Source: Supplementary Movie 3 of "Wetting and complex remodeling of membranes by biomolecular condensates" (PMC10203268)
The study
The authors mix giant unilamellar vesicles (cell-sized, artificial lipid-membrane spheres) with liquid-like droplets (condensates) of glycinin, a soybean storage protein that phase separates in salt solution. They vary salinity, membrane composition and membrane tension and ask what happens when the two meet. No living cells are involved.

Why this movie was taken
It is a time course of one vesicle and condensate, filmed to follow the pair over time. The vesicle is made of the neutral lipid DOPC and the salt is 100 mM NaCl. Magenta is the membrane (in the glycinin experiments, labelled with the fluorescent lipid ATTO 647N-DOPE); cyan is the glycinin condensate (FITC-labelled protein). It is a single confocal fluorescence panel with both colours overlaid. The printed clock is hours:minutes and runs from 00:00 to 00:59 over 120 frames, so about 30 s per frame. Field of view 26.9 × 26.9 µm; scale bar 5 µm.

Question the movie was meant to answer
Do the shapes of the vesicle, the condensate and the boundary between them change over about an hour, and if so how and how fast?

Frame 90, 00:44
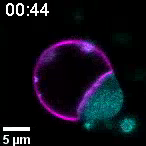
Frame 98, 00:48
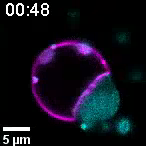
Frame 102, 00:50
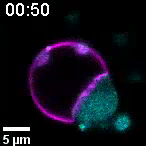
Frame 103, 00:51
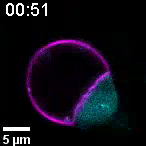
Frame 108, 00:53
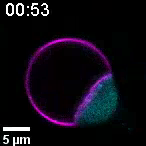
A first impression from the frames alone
A contact that stayed smooth for about 38 min becomes ruffled, and the ruffles stand in place. Seen: the boundary is one clean curve through about 00:38. Faint bumps appear near 00:40 and are clear by 00:44-00:50. Several short steps about 2 µm apart are present from 00:54 to 00:59, and they keep their places for minutes while the pair drifts. A similarly small vesicle section was smooth at 00:30, so a change of focal plane alone is an unlikely cause. Known: glycinin can ruffle bilayers that have spare area. Inference: what needs explaining is the delay, because the same pair was adhering without visible ruffles for most of the hour. Spare area may have arrived late. Possible sources are slow deflation by evaporation, light-driven oxidation of unsaturated DOPC (known to enlarge lipid area), or membrane freed as the contact flattened. Alternatively, the ruffles may have grown slowly against viscous glycinin from below the resolution limit.

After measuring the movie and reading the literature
Slow-growing membrane ruffles, already plotted by the authors
In the one vesicle filmed, the membrane touching the protein droplet looks smooth for about 38 minutes and then slowly gains ripples about 2 micrometres apart that mostly hold their places; the authors plotted and described this themselves, and this movie cannot say why it takes so long.

A lipid vesicle sticks to a soybean-protein droplet. Their shared boundary is smooth at first and rippled by the end of an hour. The first reader asked whether this is real and why it is late.

Limits first: the onset is filmed in one pair, and nothing in the paper's movies tests the cause of the delay.

The change is real in that pair. I traced the boundary in all 120 frames and measured its deviation from a smooth curve. It stays at 36-47 nm in frames 19-72, crosses a three-SD threshold at frame 80 (about 40 min) and reaches 113 nm. Clean bare membrane stays near 30 nm, apart from frames 91-100, where droplets blur the arcs. Focus jumps do occur, so I compared like planes: at matched radius 13 of 13 late frames exceed all 26 early ones, with the closest pair only 2 nm apart; widest plane 5 of 5; smallest plane 14 of 15. Artificial ripples of late size put into four smooth frames were recovered in all four; ripples under about 80 nm would be missed. The ridges sit 2 um apart and mostly hold their places, except in the blurred frames 103-108. Crispness at frame 109 is partly refocus.

Ruffles occur in 3 of 4 other movies, all already ruffled at the start. The smooth spreading pair of Movie 1 never ruffles in 41 min.

The paper reports this. Figure 7b shows the same boundary at 0, 10, 20, 40 min and 1 h. The text says ruffling is slow, begins while the contact angle is stabilizing, settles within 40-60 min and does not fluctuate. Dependence on spare area and tension is Figure 8. Figures 4 and 6 and supplement page 4 add no onset data for this pair.

The cause is open. The authors offered high viscosity to a reviewer. Their Figure 8 legend says ruffles return within a minute when tension is released, and my scaling gives about 20 s, so late supply of spare membrane is a fair alternative. My geometry only hints at it: envelope area falls 21-23 um2, or 12 with another baseline, and zero is inside the range if the radius is uncertain by 0.06 um. Against simple coupling to spreading, ruffles keep rising after the contact stops widening. Evaporation and oxidation are untested.

Verdict: observation confirmed in 1 of 1 pair, already in the source paper; cause of the delay cannot be told from these data.

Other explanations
1. Viscosity alone sets the pace (authors' reply to a reviewer). For: gradual growth; the paper's text gives 20-30 min to reach equilibrium angles; ruffles keep growing after the chord flattens. Against: return within a minute, 20 s scaling; Fig. 4b, same lipid and salt, flattens by about 15 min. Probability about 0.35.
2. Slow evaporation or deflation, a form of area supply. For: fitted volume falls 4.6-6%. Against: range includes zero at 0.06 um radius error. Untested; about 0.2, inside the 0.45.
3. DOPC photo-oxidation. Near-widest fitted radius does not grow (7.74, 7.70, 7.68 um), but new area could hide in ruffles. Untested; about 0.07.
4. Full-size ruffles present early but hidden by plane or resolution. Against: three plane-matched comparisons and the injection control; bright field in Fig. 7a is largely smooth at 0-20 min and textured at 1 h. About 0.05. Growth from below 0.08 um is allowed.
5. Splice, display or compression artefact: the pattern stays put under drift, and the paper's own figure shows it. Below 0.02.
The remainder is a mixture or an unlisted cause.

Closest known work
Nearest: PMC10203268, the source (opened): same pair, sequence, standing ruffles, area and tension dependence. Left as new: only a measured roughness curve with an onset near frame 80, and the remark that within-a-minute return sits badly with viscosity alone.
PMC11926106 (passages opened): glycinin ruffling and tubulation with excess area; no ruffle onset timing in passages read.
PMC11187966 (passages opened): light-made membrane area drives fast reversible engulfment, and passive deflation is said to take up to an hour; engulfment rather than ruffles.
PMC10539446 (passages opened): glycinin condensates coalesce within minutes; no ruffle timing in passages read.
PMC11214096 (abstract only): nanotubes become double-membrane sheets at another condensate interface.

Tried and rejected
Claim in my first version that the contact lengthens throughout with no plateau: withdrawn, the slope is -0.004 um/min in frames 103-120. Claim that the envelope loses 3% area: downgraded, baseline- and radius-dependent (-1.6% with frames 8-13). Early matched group 1-24 (35-72 nm), left out of the first range list, is now included. Centroid residual: less sensitive, 23 to 39 nm. Contact-to-bare brightness as hidden area: follows focal plane, 0.90-1.23, no trend, red near saturation. Raw radius as shrinkage: dominated by focal jumps. Refocus as whole cause: rejected, since roughness rises in frames 77-102 within one continuous run. Movie 5 as test of return: ends aspirated. Searches on photo-oxidation and growth theory: nothing directly relevant.

